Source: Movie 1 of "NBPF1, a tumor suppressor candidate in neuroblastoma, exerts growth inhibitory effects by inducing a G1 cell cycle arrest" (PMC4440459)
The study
The authors put extra NBPF1, a candidate tumor suppressor, into cultured human cells and test what it does to the cell cycle and to cell fate. In live imaging they compare cells given EGFP-NBPF1 with cells given a control fusion protein, EGFP-luciferase.

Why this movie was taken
It is the control of that comparison. Human embryonic kidney cells (HEK293T) were transiently transfected with an EGFP-luciferase plasmid (SV40 promoter); no aphidicolin (a DNA replication blocker used in other movies) is listed for this one. EGFP fluorescence is shown in pseudocolor for its level, blue low and yellow high, over a grey DIC image of all the cells; cells without visible EGFP appear grey. One panel, spinning disk microscope, 40x oil objective, 37°C, 5% CO2. Filming began 48 h after transfection; one image every 10 min for about 15 h; printed clock 0 to 910 min. Scale not given.

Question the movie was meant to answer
What happens over about 15 h to the EGFP level and to the behavior of cells carrying the control protein?

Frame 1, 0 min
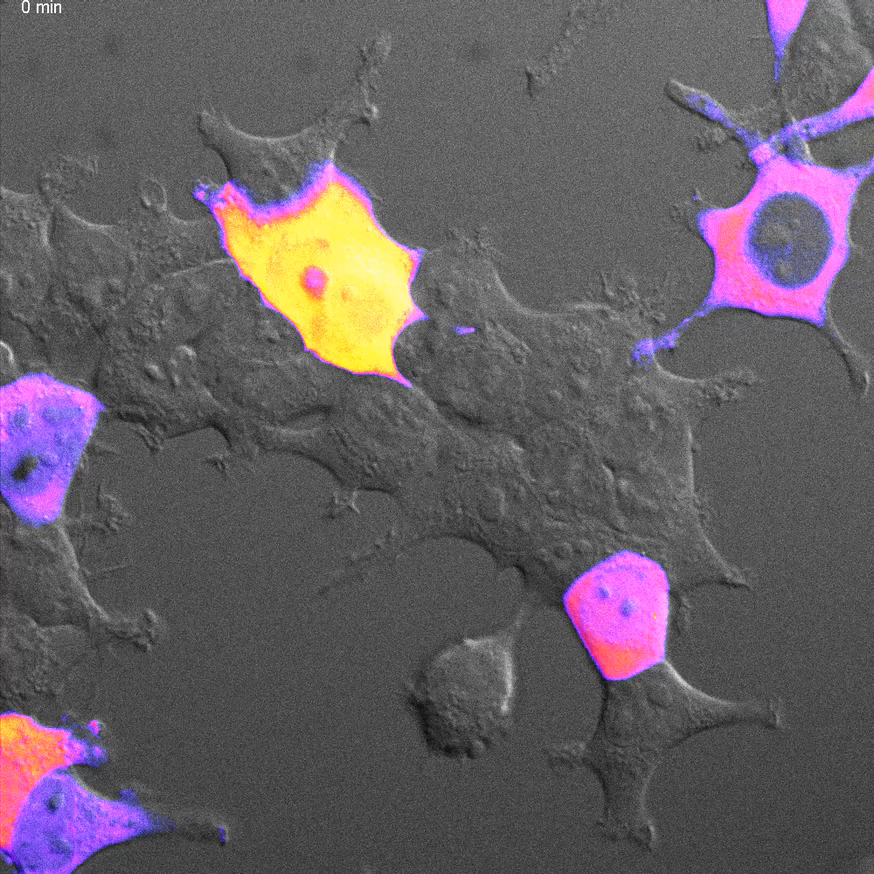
These are HEK293T cells, a human kidney line that grows as loosely attached islands and normally divides about once a day. Only cells that took up plasmid make EGFP-luciferase, and 293T cells also carry SV40 large T antigen, which can replicate plasmids bearing an SV40 origin, if this one has it. A cell's EGFP level reflects plasmid dose and synthesis, minus degradation and dilution at division. Luciferase has no expected role in cell-cycle control, so this movie tests how cells fare with transfection, a foreign protein and imaging alone.

At 48 h after transfection, expression is established but very uneven: one cell in the central island is near the top of the scale, several others are moderate, and most neighbors show no visible EGFP. The carriers look healthy, being spread, attached to neighbors and extending processes. The fusion fills the cytoplasm, but one stellate cell largely excludes it from its round nucleus, as expected for a protein of roughly 90 kDa, too large to diffuse freely through nuclear pores. In other cells it also seems to occupy the nucleus, leaving darker spots that are probably nucleoli; perhaps it was trapped there when the envelope re-formed after an earlier mitosis. One unlabelled cell is rounded, which could mean mitosis or poor attachment; a single frame cannot tell.

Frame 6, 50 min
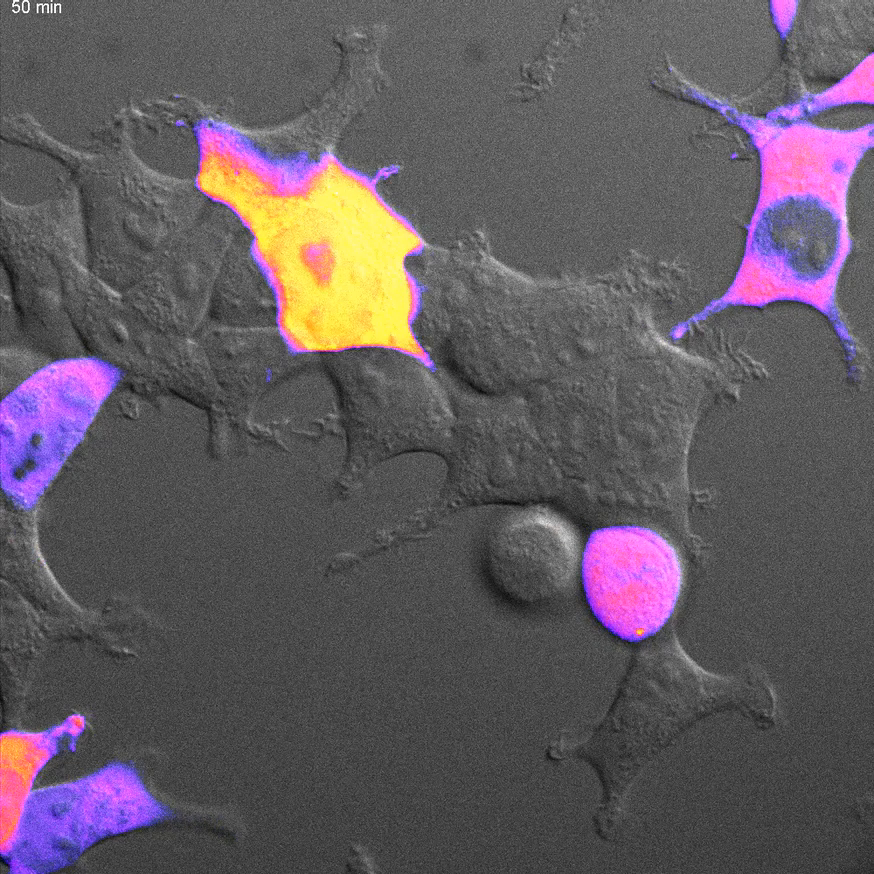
Two adjoining cells at the island's lower edge are probably entering mitosis, one of them carrying EGFP-luciferase. The carrier's dark, probably nucleolar, spots vanish within the first 10 to 20 min, before it pulls in its corners and becomes an egg-shaped, nearly uniformly labelled cell by 50 min. That order fits nucleolar disassembly in prophase, then rounding as adhesions loosen and the actomyosin cortex stiffens, although rounding also shifts the focal plane and could hide nucleoli. Its EGFP level stays about the same.

The unlabelled cell becomes a smooth sphere by 10 min and is drawn up to the island, probably by its shortening tether. Its lack of blebbing favors mitosis over dying, but neither cell has yet divided.

The brightest cell stays near the top of the scale while spreading a thin sheet beneath or over its neighbor. The stellate cell narrows, and its nucleus still excludes most of the fusion, so its envelope appears intact.

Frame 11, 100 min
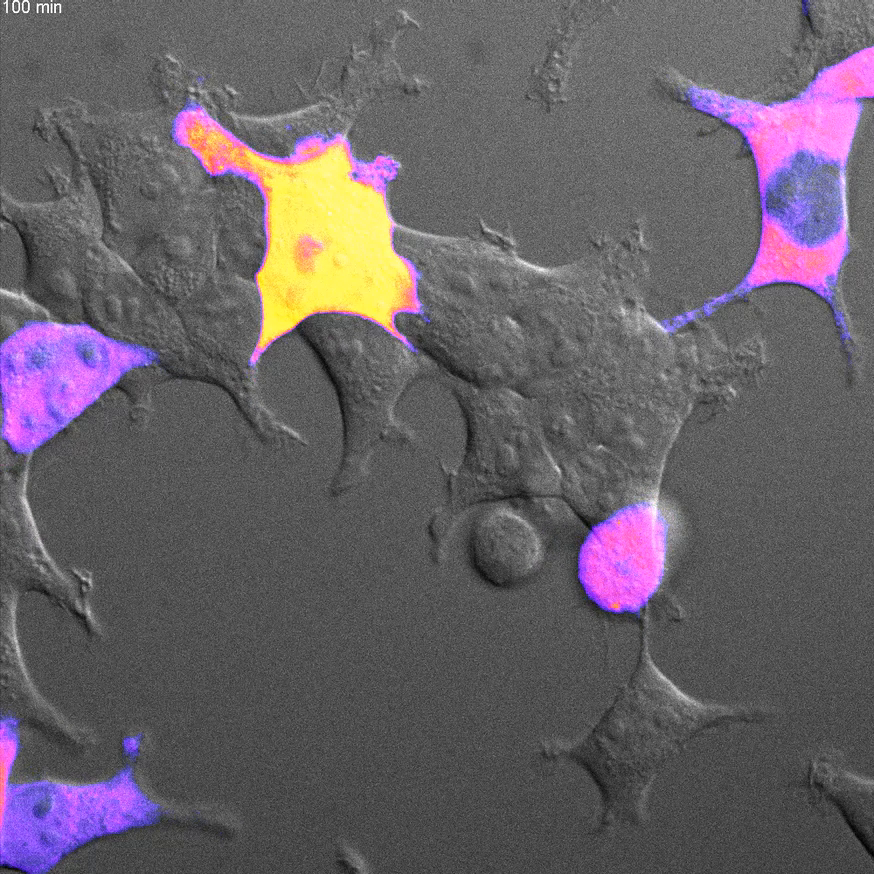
The unlabelled rounded cell completes mitosis, confirming the earlier reading. It splits between 50 and 60 min, about 50 min after rounding, an ordinary mitotic duration for cultured human cells. One daughter is briefly lumpy, probably from the blebbing that releases cortical pressure during cytokinesis, and smooth by 70 min. The daughter nearer the island then fades from view, probably reattaching or slipping beneath its neighbors, while its sister remains round.

The EGFP-luciferase carrier beside them is now a sphere with a similar EGFP level. A dim band crosses it, faint at 50 min and clearest at 90, probably the metaphase plate, where packed chromosomes exclude the fusion. At 100 min it stops being round and an unlabelled, out-of-focus bulge stands alongside; it is probably beginning to divide along a tilted axis, but two daughters are not yet clear.

The brightest cell draws its thin sheet into a narrow arm and pulls out a tapered tail without visible dimming. A transient streak of fusion crosses the stellate cell's nucleus, perhaps cytoplasm in an envelope fold, and the rest of the nucleus, almost empty at the start, gains a faint haze of fusion.

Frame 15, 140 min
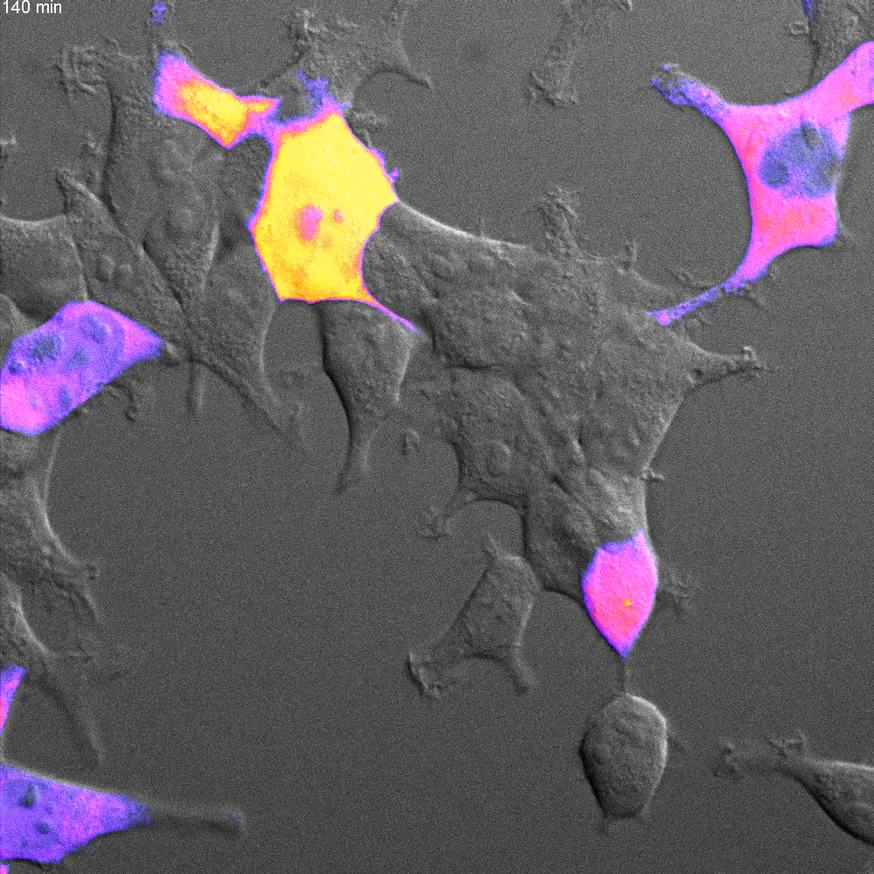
The unlabelled daughter that stayed round now returns to interphase form: it puts out ruffling feet at 110 to 120 min and is flat and anchored by 140 min, about 80 min after dividing. Cells normally rebuild adhesions and relax the cortex once mitotic kinase activity falls.

The EGFP-luciferase carrier probably divides between 100 and 110 min: its labelled profile shrinks by about a fifth in that one step, without dimming, while the out-of-focus bulge lies beside it. Loss of part of the cell at unchanged brightness is what division predicts, since it shares out protein without changing its concentration. The remaining body becomes lemon-shaped between the island and a short tether, so it has left its rounded, mitotic form. However, no second labelled daughter appears in the focal plane; it may lie above the island, so division remains unproven. The unlabelled cell tethered to it withdraws its processes and becomes egg-shaped, perhaps entering mitosis itself.

The brightest cell's arm thins to a narrow neck, leaving a fusion-filled lobe almost isolated. Its nucleolus-like dark spots persist, arguing against mitosis. The stellate cell's nucleus becomes indented while still excluding most of the fusion, which supports an envelope fold.

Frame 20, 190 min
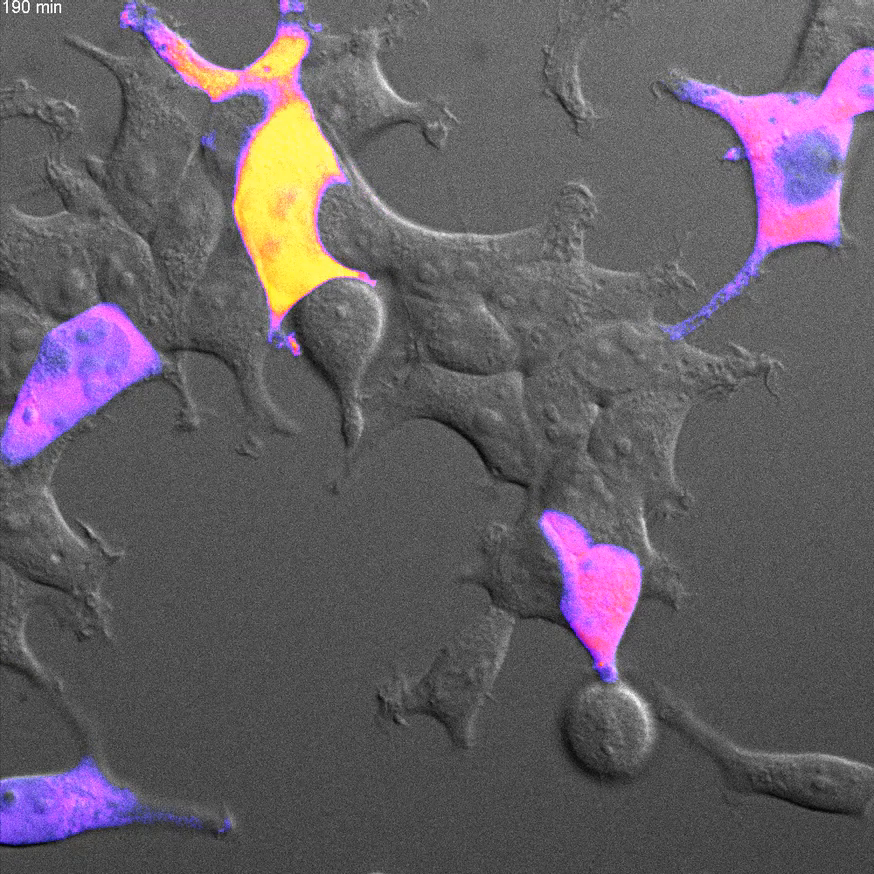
The unlabelled cell tethered below the island now appears to be in mitosis, as its rounding suggested: it withdraws its last processes by 160 min and is a smooth sphere by 170. It has not divided by 190 min, still within an ordinary mitotic duration.

Its EGFP-luciferase neighbor extends a labelled lobe up along the island from 160 min, and by 190 min a cleft separates this lobe from the main body. The lobe may be the missing second daughter flattening into view, which would fit its similar EGFP level, but a simple protrusion looks much the same.

The brightest cell's nearly isolated lobe rejoins it through a broader bridge, so the neck was a reversible shape change. As its body narrows between neighbors, its nucleolus-like spots fade. This could be early prophase, but thickening or a focus shift could hide them, and the cell has not rounded. Its fusion level stays near the top of the scale.

The stellate cell's nucleus becomes rounder again, so the indentation was temporary. It still excludes most of the fusion, but its interior now carries roughly a fifth of the cytoplasmic level, so some fusion or a fragment of it is probably getting in.

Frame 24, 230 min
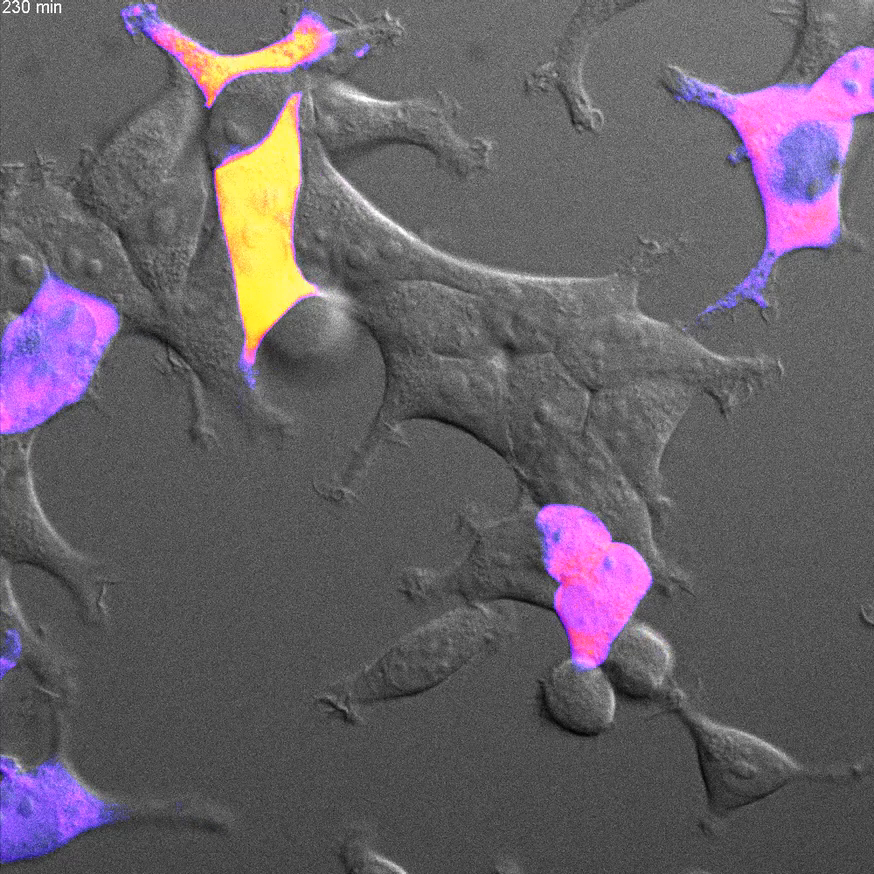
The unlabelled cell below the island finishes mitosis, splitting between 200 and 210 min, about 40 min after becoming a sphere, and its daughters are still round at 230 min. Another unlabelled cell, beside the brightest one, withdraws its tail by 200 min and becomes a smooth sphere that rises out of focus; it is probably entering mitosis but has not divided.

The EGFP-luciferase carrier's two lobes broaden and stay separated by a cleft, each with its own dark spots by 230 min. This strengthens the case for two daughters with similar fusion levels, as equal partitioning predicts, though separate nuclei are not clearly resolved.

The brightest cell's nucleolus-like spots are distinct again at 200 min before fading as it narrows, which weakens the earlier suggestion of prophase. Its link to the upper lobe breaks, touches again and is lost from view by 230 min, with an unlabelled neighbor between them. A thin bridge may persist out of focus, or the lobe may be a separate cell. The fusion level shows no clear fall, and the stellate cell's nucleus still excludes most of it.

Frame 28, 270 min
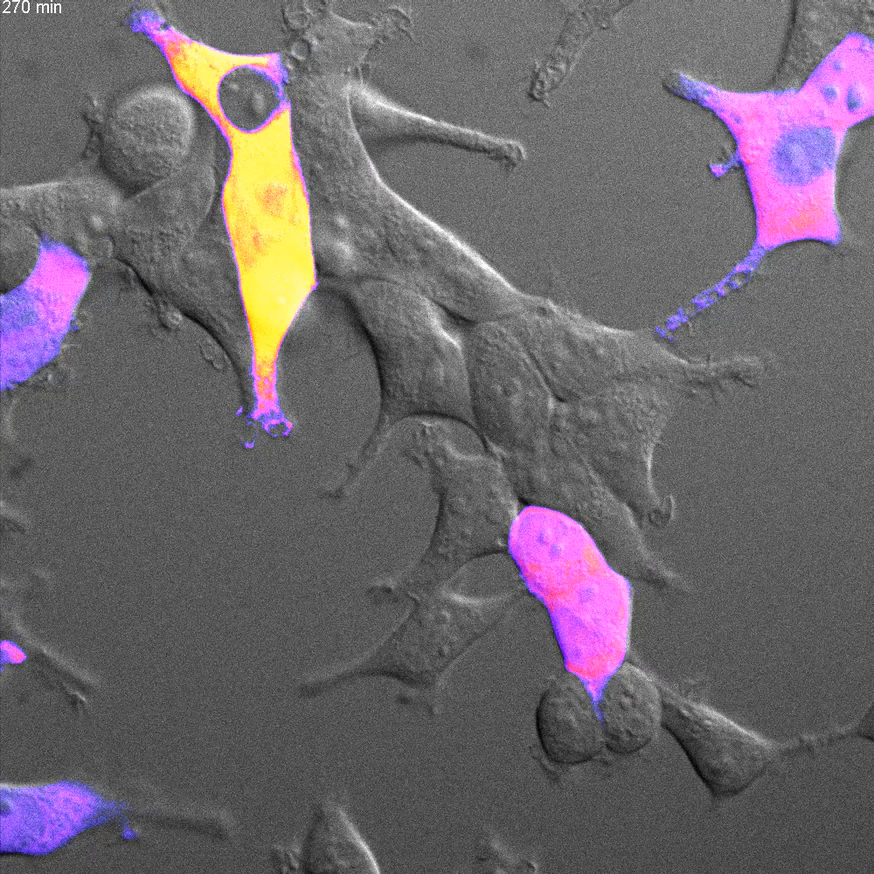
The brightest EGFP-luciferase cell regains a broad link to its upper lobe by 250 min, which favors one cell over two, although contact between two equally bright cells could look similar. From 260 min its labelled cytoplasm closes around a round unlabelled region containing nucleolus-like spots. This is probably part of a neighbor being wrapped rather than taken in; a fusion-excluding nucleus is less likely, because labelled cytoplasm did not surround the region earlier. The cell also pushes out a ruffling foot, and its own nucleolus-like spots become distinct, so it is most likely in interphase, with its fusion level still near maximum.

An unlabelled neighbor rounds by 250 to 260 min and shows a faint midline band at 270 min, probably a metaphase plate. The unlabelled sphere that had risen out of focus disappears from view, so its outcome is unknown.

The presumed labelled daughters press together with similar fusion levels, closing their cleft except for a faint boundary. Below them, the unlabelled daughters begin to lose their roundness. The stellate cell's thin process reaches the island's edge.

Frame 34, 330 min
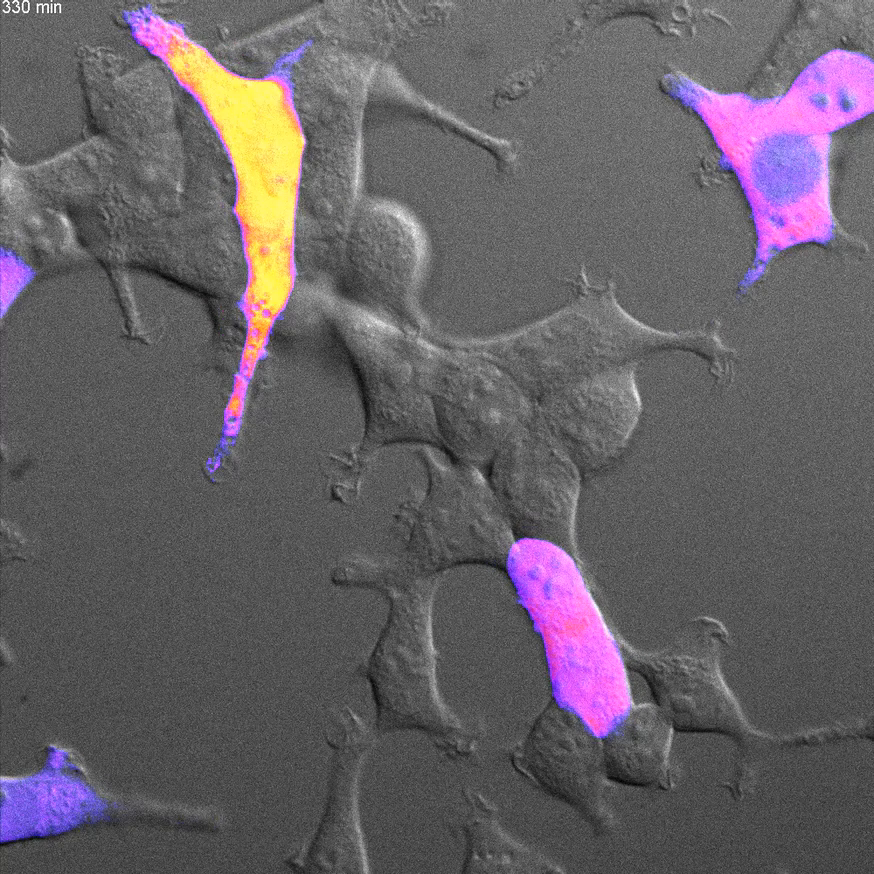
The unlabelled cell with the suspected metaphase plate divides, confirming that reading: it stays round at 280 min, turns lumpy at 290, and is two smaller bodies by 300. The daughters flatten by 330 min, faster than the earlier pairs. The older unlabelled daughters below the island also put out feet and regain angular shapes. Two more unlabelled island cells bulge into rounded forms by 320 to 330 min, probably approaching mitosis.

The brightest EGFP-luciferase cell releases the region it had wrapped, which shrinks and is gone by 300 min, favoring a transient enclosure of a neighbor. Its foot becomes a long tail containing round, fusion-excluding compartments from 280 min. These are probably fluid-filled macropinosomes formed by ruffling, though vacuolation from stress is possible. The cell body stays near the top of the scale.

The presumed labelled daughters now share a smooth outline, but a band of brighter cytoplasm lies between two nuclear regions, each with its own nucleolus-like spots. That fits two pressed-together daughters, although one cell with two nuclei would look similar. The stellate cell retracts its thin process. Its nucleus keeps a sharp outline but now holds roughly a quarter of the cytoplasmic fusion level, against almost none at the start.

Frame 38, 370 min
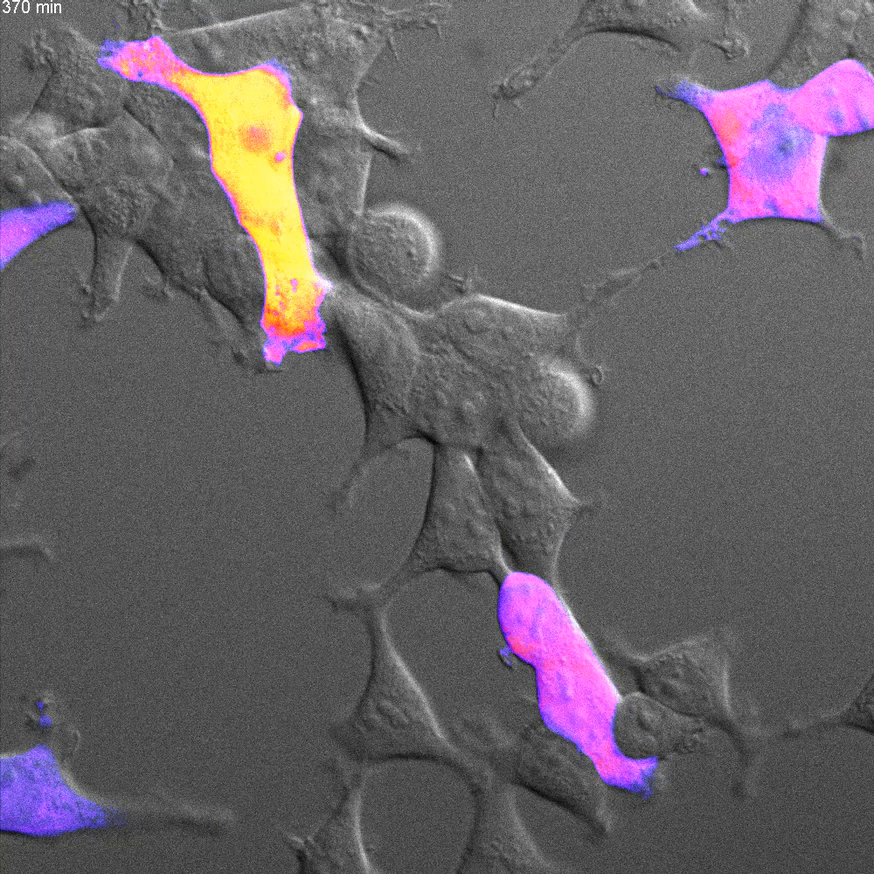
The two bulging unlabelled island cells become smooth spheres by 340 to 350 min and stay round, supporting mitotic entry; neither has divided.

The brightest EGFP-luciferase cell retracts its long tail between 340 and 360 min, leaving a thin retraction fiber at 350, and builds a broad ruffling foot against the island. Its adhesions at the tip probably released while actomyosin pulled the cytoplasm back. Fusion-excluding compartments become fewer, which fits transient macropinosomes better than progressive vacuolation. The fusion level stays near the top of the scale.

The stellate cell's process meets one from the island at 340 min, and the two cells stay joined by a thin strand through 370 as the island cell's own process draws back. At 370 its nuclear edge looks ragged and the interior carries roughly 30% of the cytoplasmic fusion level. The filling has built up over hours in a cell that stays spread, so slow entry through an intact, perhaps folded, envelope is likelier than breakdown for mitosis.

The presumed labelled daughters develop a notch and extend a foot between the unlabelled daughters. The notch modestly favors two cells, but does not prove it.

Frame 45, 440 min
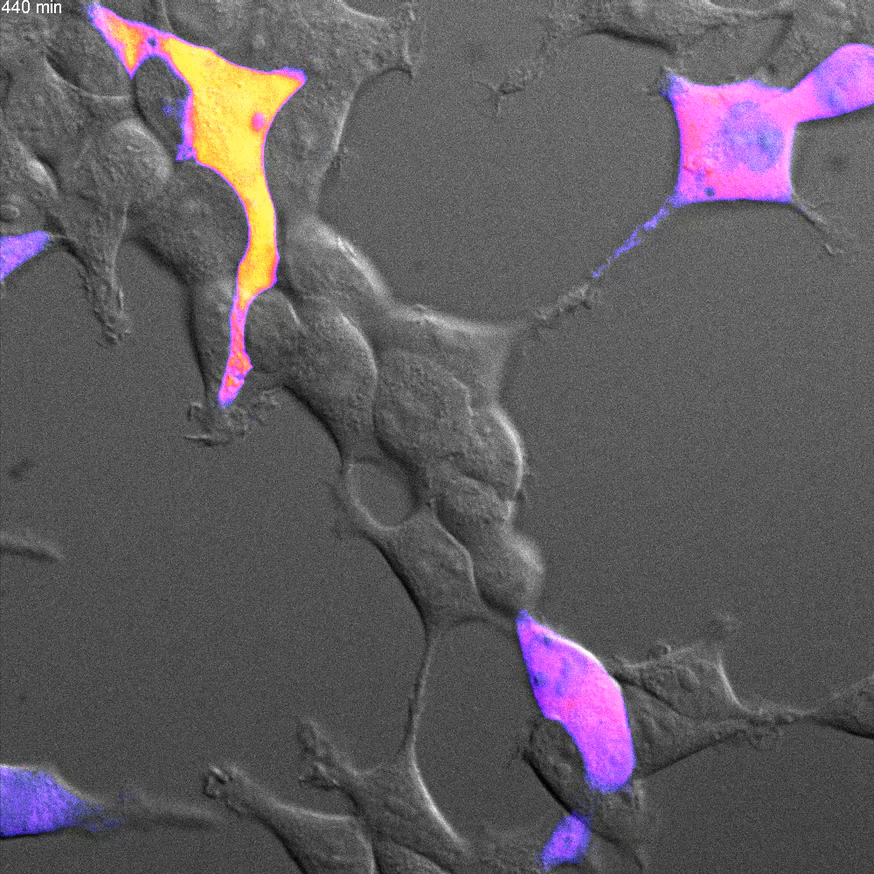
Mitosis continues in the unlabelled part of the island. The sphere on its outer side is replaced at about 400 min by a smaller rounded body, probably a daughter, although its sister is unclear. The cell below swells from 380 min, is rounded by 400 and appears as two adjoining bodies at 440, so it has probably divided about 40 min after rounding. The sphere beside the brightest cell turns lumpy at 380 min, then sinks and loses its roundness, as expected after mitosis, but its split is not resolved.

The brightest EGFP-luciferase cell draws its foot into a long, thin tail, still anchored near the island's edge, while its upper arm curves around an unlabelled neighbor. This is most likely interphase motility, with no clear loss of fusion.

The stellate cell stays joined to the island by the strand, along which its labelled process lengthens. Its nucleus remains outlined but only partly excludes the fusion, holding about a third of the cytoplasmic level, which continues the slow filling.

The presumed labelled daughters lose their notch, weakening that hint of two cells. Their lower foot extends from 420 min; its tip looks detached by 440, perhaps because a neighbor covers the link.

